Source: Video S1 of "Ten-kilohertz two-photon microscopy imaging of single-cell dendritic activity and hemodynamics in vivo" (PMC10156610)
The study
The authors build a fast two-photon microscope that scans with acousto-optic deflectors, alongside a resonant-galvo path for wider views, and test it on neurons and blood flow in the auditory cortex of living mice.

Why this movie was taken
It is one of three example recordings of a dye-labelled vessel at different frame rates. The mouse is head-fixed with a cranial window; the results text says awake, while the methods describe anaesthesia for the dye injection. Texas Red dextran (70 kDa), injected into the tail vein, labels the blood serum (bright, greyscale); blood cells are not themselves stained. Single panel, one focal plane, recorded at 1600 frames per second (0.625 ms per frame) and slowed to 160 fps; whether every recorded frame is kept in this file is unsure. The listed pixel size for this mode is 0.133 µm, so the field is about 33 µm wide. No clock or scale bar is visible.

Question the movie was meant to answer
Can blood cell movement be followed within a labelled vessel at this frame rate, and how do the cells move?

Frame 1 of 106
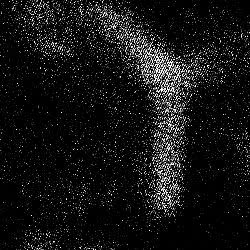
The plasma of a small cortical vessel carries the Texas Red dextran here, in a lumen roughly 4–5 µm across by the listed pixel size, which makes this most likely a capillary. The vessel bends, and a fainter limb meets it at the bend, probably a branch leaving the focal plane. The main limb also fades out abruptly at its far end, where it probably dives or rises out of focus.

In brain capillaries generally, tight junctions between endothelial cells keep 70 kDa dextran inside the lumen. The dark tissue alongside fits that, though faint patches elsewhere are probably other vessels near the plane. Mouse red cells, about 6 µm wide at rest, must fold to pass through such a tube, usually in single file. They exclude the dye, so each should appear as a moving shadow separated from the next by bright plasma.

In awake mouse cortex, capillary red cells average about 0.7 mm/s, ranging from 0.1 to 3.6 mm/s (PMC6636997). At 1 mm/s a cell would advance only about 0.6 µm in 0.625 ms, so successive frames should catch the same cell, showing its direction, speed and route through the junction.

At this instant plasma fills most of the visible lumen. Both limbs look about a third dimmer than the bend, probably because the lumens merge there into a wider pool of dye, so the dimmer stretch beyond the bend need not be a cell. One frame cannot show flow.

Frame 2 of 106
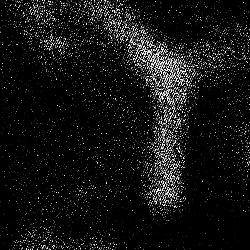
The vessel shows no resolvable cell passage over this interval. Dextran-filled plasma still occupies the bend and the main limb, and the straight limb is evenly filled along its length. The slightly dimmer stretch beyond the bend persists at the same place, and the whole limb shares it, so it is probably a standing difference in dye between the limb and the wider junction. A red cell would darken only a few microns of lumen and should move.

The main limb, its fainter branch and the neighbouring dye-filled patches all sit shifted together, by roughly 0.4 µm. A common shift would be tissue motion or scan jitter rather than flow, and is nearly as large as the advance expected of a cell at 1 mm/s in 0.625 ms. Direction and speed therefore need a shadow that keeps moving relative to the vessel wall over several frames.

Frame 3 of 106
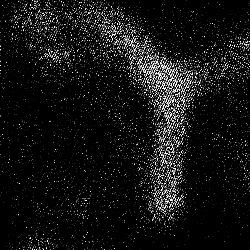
The vessel and its surroundings move together here, and no blood cell in the main limb can yet be told apart from that motion. The bend, the far end of the main limb and the separate dye-filled patches beside it all shift the same way, by about 1.3 µm. Flow moves cells relative to the wall, whereas this carries the wall along, which supports the earlier suspicion of a common shift.

If this is a true 0.625 ms step, the tissue would be moving at about 2 mm/s, far faster than the pulse, breathing or body movement usually drives the cortex. Scan jitter, or a file that omits recorded frames, is therefore more likely.

Allowing for the shift, plasma dye stays even along the straight limb. The outer end of the side branch was a little short of dye two frames ago and has now filled. A cell leaving along the branch would do that, but the change is small, and a focus change would explain it too.

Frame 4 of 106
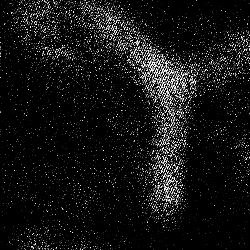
The vessel shows no blood cell passage that stands out from photon noise over this interval. Plasma dye stays continuous around the bend and along the main limb. The stretch just beyond the bend keeps the same slightly lower dye as the rest of its limb, so I would not call it a shadow. The vessel and nearby patches shift by only about 0.3 µm, and back the opposite way from the previous step, which suits scan jitter better than steady tissue drift.

In awake mouse cortical capillaries, about 40 red cells pass per second at about 0.7 mm/s on average (PMC6636997). That implies a cell every 17–20 µm or so, very unevenly spaced, so one or two might be expected along the roughly 30 µm of main lumen in view. Dye varies by only about 10% along the straight limb, and a cell folded across this narrow lumen should displace much more than that, so a plasma-rich gap between cells is the likelier reading. Flow direction remains unreadable.

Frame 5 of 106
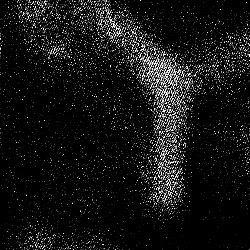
The capillary still shows no blood cell that can be followed from frame to frame. Plasma dye now fills the stretch just beyond the bend slightly more evenly, but its level there differs from the earlier frames by little more than noise. The bend itself has stayed brighter than both limbs in every frame so far, which fits a fixed difference between a wide junction and narrower tubes better than a travelling or stalled cell.

Dye looks slightly thinner at the outer corner of the bend, where the branch meets the main limb. A cell entering the junction could exclude plasma there, but a small focus change could do the same, and one frame cannot separate them. The far end of the limb and the separate patch below it both shift slightly toward the bend, another small step the same way as the last. A run of small steps one way after a single jump the other is what a repeating scan error would give. Flow direction and speed remain unreadable, and the straight limb still holds a plasma-rich stretch with no cell in it.

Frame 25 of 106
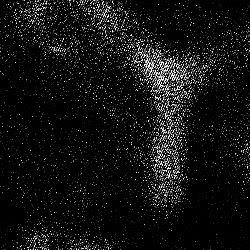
Red cells now pass through the junction, and the straight limb feeds it. Between about frames 6 and 19 at least three dye-poor gaps enter at that limb's far end and reach the bend, each taking four or five frames. The last is isolated and about 4 µm long, close to a folded red cell. Relative to the vessel wall they advance about 3 µm per frame, or roughly 5 mm/s if every recorded frame is kept. Jitter would carry the walls along too, and a focus change would not move gap after gap the same way.

Both other limbs carry the dye-poor stretches away. In the side branch one travels outward at about frames 13–20 and another at 21–25, and plasma behind the second now fills the branch mouth to give a clear Y, while the branch farther out is dim. In the oblique limb a longer dye-poor stretch left the bend near frame 18 and now lies about halfway along it, moving much more slowly, near 1.5 mm/s. Slower flow is expected where one stream divides between two tubes.

Thinner dye at the straight limb's far end is probably the next cell arriving. The speed is far above the capillary average but close to the 4.7 mm/s reported for first-order capillaries branching from penetrating arterioles (PMC6971292).

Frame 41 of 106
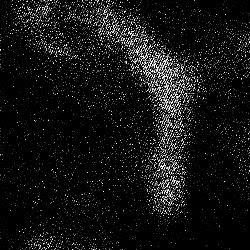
Single red cells arrive along the straight limb and most likely leave by the side branch. Two isolated gaps, each about 5 µm long, enter the straight limb's far end at about frames 26 and 30 and reach the bend about four frames later, again near 5 mm/s. Each is followed by a dye-poor gap moving outward along the side branch, the first at about frames 32–38 and the second from frame 38 or 39. The second now fills much of the branch, with plasma closing in behind it at the root. Gaps here advance about 1.5 µm per frame, between 2 and 3 mm/s.

The oblique limb shows no matching gap. Its earlier dye-poor stretch moved outward and left the field by about frame 32, and plasma has filled it since. Two cells in succession choosing the branch would fit a junction where cells follow the faster of the two outflows, as red cells generally do at unequal bifurcations. The branch is faint, so this assignment rests mainly on timing.

After the second cell, the straight limb stays filled with plasma up to this moment, so the traffic is uneven. The whole field still jitters by 1 µm or more between some frames, but it cannot move dye toward the bend in one limb and away from it in another.

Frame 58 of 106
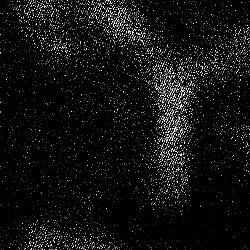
A train of red cells has passed from the straight limb into the oblique limb. From about frame 43 a dye-poor stretch enters at the straight limb's far end and lengthens until it covers some 13 µm, so it probably holds several cells close together. It reaches the bend around frame 48, the bend dims by about a quarter from frames 51 to 57, and the gap then appears in the oblique limb. At this moment it spans about 6 µm from the bend outward, separating bright plasma at the junction from plasma farther along. Its leading edge advances away from the bend, so the oblique limb is an outflow.

The side branch's earlier gap has left by its outer end. While the train crosses the junction the branch root dims and then refills, yet no clear gap travels outward along it. The train therefore probably went mostly into the oblique limb, unlike the two single cells before it. Crowding at the junction could send cells into the slower limb, though this is a guess and the branch is faint.

Plasma has refilled the straight limb behind the train, and another cell-sized gap is just entering its far end.

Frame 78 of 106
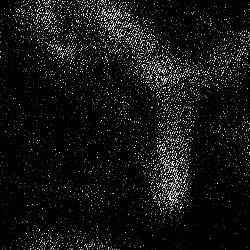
A second long train of red cells is reaching the junction from the straight limb, which confirms that limb as the feed. Its dye-poor stretch enters at about frame 71, covers nearly the whole limb by frame 75, and plasma then fills in behind it from the far end. The rear edge advances about 2.7 µm per frame, between 4 and 5 mm/s, leaving a dye-poor stretch of about 8 µm that now lies across the approach to the bend and the bend itself. Jitter would carry the walls along too, and a focus change would not readily advance an edge in sequence.

Before this, the previous train moved outward along the oblique limb at roughly 1.5 mm/s and left the field at about frame 71. A single cell-sized gap crossed the straight limb at frames 57–62, with a fainter one after it at 64–68. A gap then travelled outward along the side branch at about frames 67–72, while plasma stayed continuous behind the train in the oblique limb. The branch therefore probably took at least the first of these cells, as it did earlier single cells.

The straight and oblique limbs differ little in lumen width, so the threefold lower speed in the oblique limb mostly reflects division of the flow, with any tilt out of the focal plane adding to it.

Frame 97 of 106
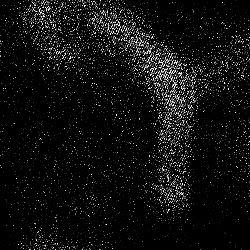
The train of red cells has divided at the junction, and dye-poor stretches have left along both outflow limbs. The bend is darkest at about frames 78–83. From there one dye-poor stretch moves outward along the side branch, emptying dye from it progressively until about frame 90, and another moves more slowly along the oblique limb, reaching its far end at about frames 93–97. Plasma follows both, so the oblique limb is bright again nearly to its far end. This supports outflow along both limbs at once.

In the straight limb, smaller and less distinct gaps followed the train at about frames 80–88, then a plasma-rich stretch, then a new dye-poor stretch from about frame 92 onward. At this moment it occupies some 10 µm of the straight limb short of the bend, probably two or more cells, while the plasma ahead of it fills the bend.

The side branch stays faint, partly because smaller gaps pass along it and partly because it may lie slightly out of focus. Lumen width shows no clear change, so passing cells explain the fluctuations better than constriction. Cells within the dividing train are not separated from one another, so how many took each limb cannot be counted.

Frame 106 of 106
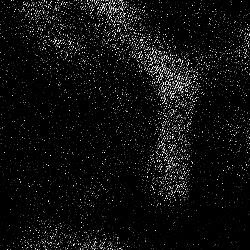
The straight limb feeds the junction, and blood leaves along both other limbs. In the last five frames a dextran-rich stretch begins near the straight limb's far end, travels along it and now fills the bend, with thinner dye behind where another group of cells has entered. The dye-poor stretch ahead of it, probably several blood cells, crossed the bend at about frames 100–105 and has moved on into the oblique limb. In the side branch a dye-poor stretch spreads outward from the root over the same frames, with plasma starting to return at the root, so this group of cells also appears to divide. Shared jitter cannot move dye in different directions at once, so the bend is a diverging bifurcation.

The plasma covers roughly 12 µm in four steps, or nearly 5 mm/s. Irregularly dropped frames are unlikely, because the shared jitter has repeated every four frames without a break. The speed is several times the capillary average, but matches the 4.7 mm/s reported for first-order capillaries next to penetrating arterioles (PMC6971292), so this is probably a vessel close to its arteriole. The frame rate resolves well-separated cells and packets of cells and plasma, but not the individual cells within a packet.

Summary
Plasma labelled with Texas Red dextran fills a small branching cortical vessel, about 4 µm across by the listed pixel size. Unstained blood cells, most likely red cells, cross it as dye-poor gaps. Times below assume that every recorded frame is kept, which makes the movie about 66 ms long. The shared jitter repeats every four frames without a break, so irregularly dropped frames are unlikely.

During the first 3 ms, plasma fills the straight limb and no cell crosses it. By 15 ms (frame 25), at least three gaps have run along the straight limb to the bend, and dye-poor stretches leave along both the side branch and the oblique limb. By 25 ms (frame 41), two single-cell gaps have reached the bend, with matching gaps only in the side branch. By 36 ms (frame 58), a train of cells has passed mainly into the oblique limb. At 48 ms (frame 78), a second train reaches the bend, and by 60 ms (frame 97) it has left along both limbs. At 66 ms (frame 106), another packet of plasma follows another group of cells. The straight limb therefore feeds both others. Lumen width shows no clear change, so cell traffic explains these fluctuations better than constriction.

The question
The movie answers the question largely yes. Once the shared jitter is removed and the vessel is followed along its axis, gaps trace continuous paths from the straight limb's far end to the bend and outward again. Well-separated gaps, such as those entering at about frames 15, 26, 30 and 57, are 4–5 µm long and probably each hold one cell. Cells within trains are not separated, and nothing labels them as red cells. The paper's other recordings of what appears to be this vessel, at narrower frame sizes, show the same direction of flow.

Blood moves at about 5 mm/s in the straight limb, 2.7 mm/s in the side branch and 1.5 mm/s in the oblique limb. The two outflow speeds sum to about four-fifths of the inflow, as expected if one stream divides between tubes of similar width, allowing for limbs tilted out of the plane. The kymograph supplied crosses the bend without following the vessel axis, so it shows the dim spells but gives no reliable speed.

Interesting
First, the junction may divide cells unevenly from moment to moment. Single cells at frames 26–34 have matching gaps only in the faster side branch, whereas the train at frames 43–58 goes mainly into the slower oblique limb. Kilohertz imaging elsewhere has found bifurcations in mouse cortex that send all red cells one way and others that split them evenly (PMC9191662). My confidence is moderate for the single cells and low for the train, because the branch is faint. Labelled red cells counted in all three limbs over many heartbeats would test it.

Second, cells arrive in irregular groups. About a dozen dye-poor gaps enter in 66 ms, some single and some as trains 13 µm long, with plasma-rich stretches between. I am confident of the grouping, since the gaps travel, but the true rate needs seconds of recording.

Third, the flow is fast. It is several times the average of 0.7 mm/s in awake cortical capillaries (PMC6636997), but close to that of first-order capillaries leaving penetrating arterioles (PMC6971292). With a diverging junction, this suggests a vessel close to its arteriole. The movie spans less than one typical mouse cardiac cycle, so a heartbeat peak could also raise the speed. Tracing the vessel upstream and recording an electrocardiogram would separate these.

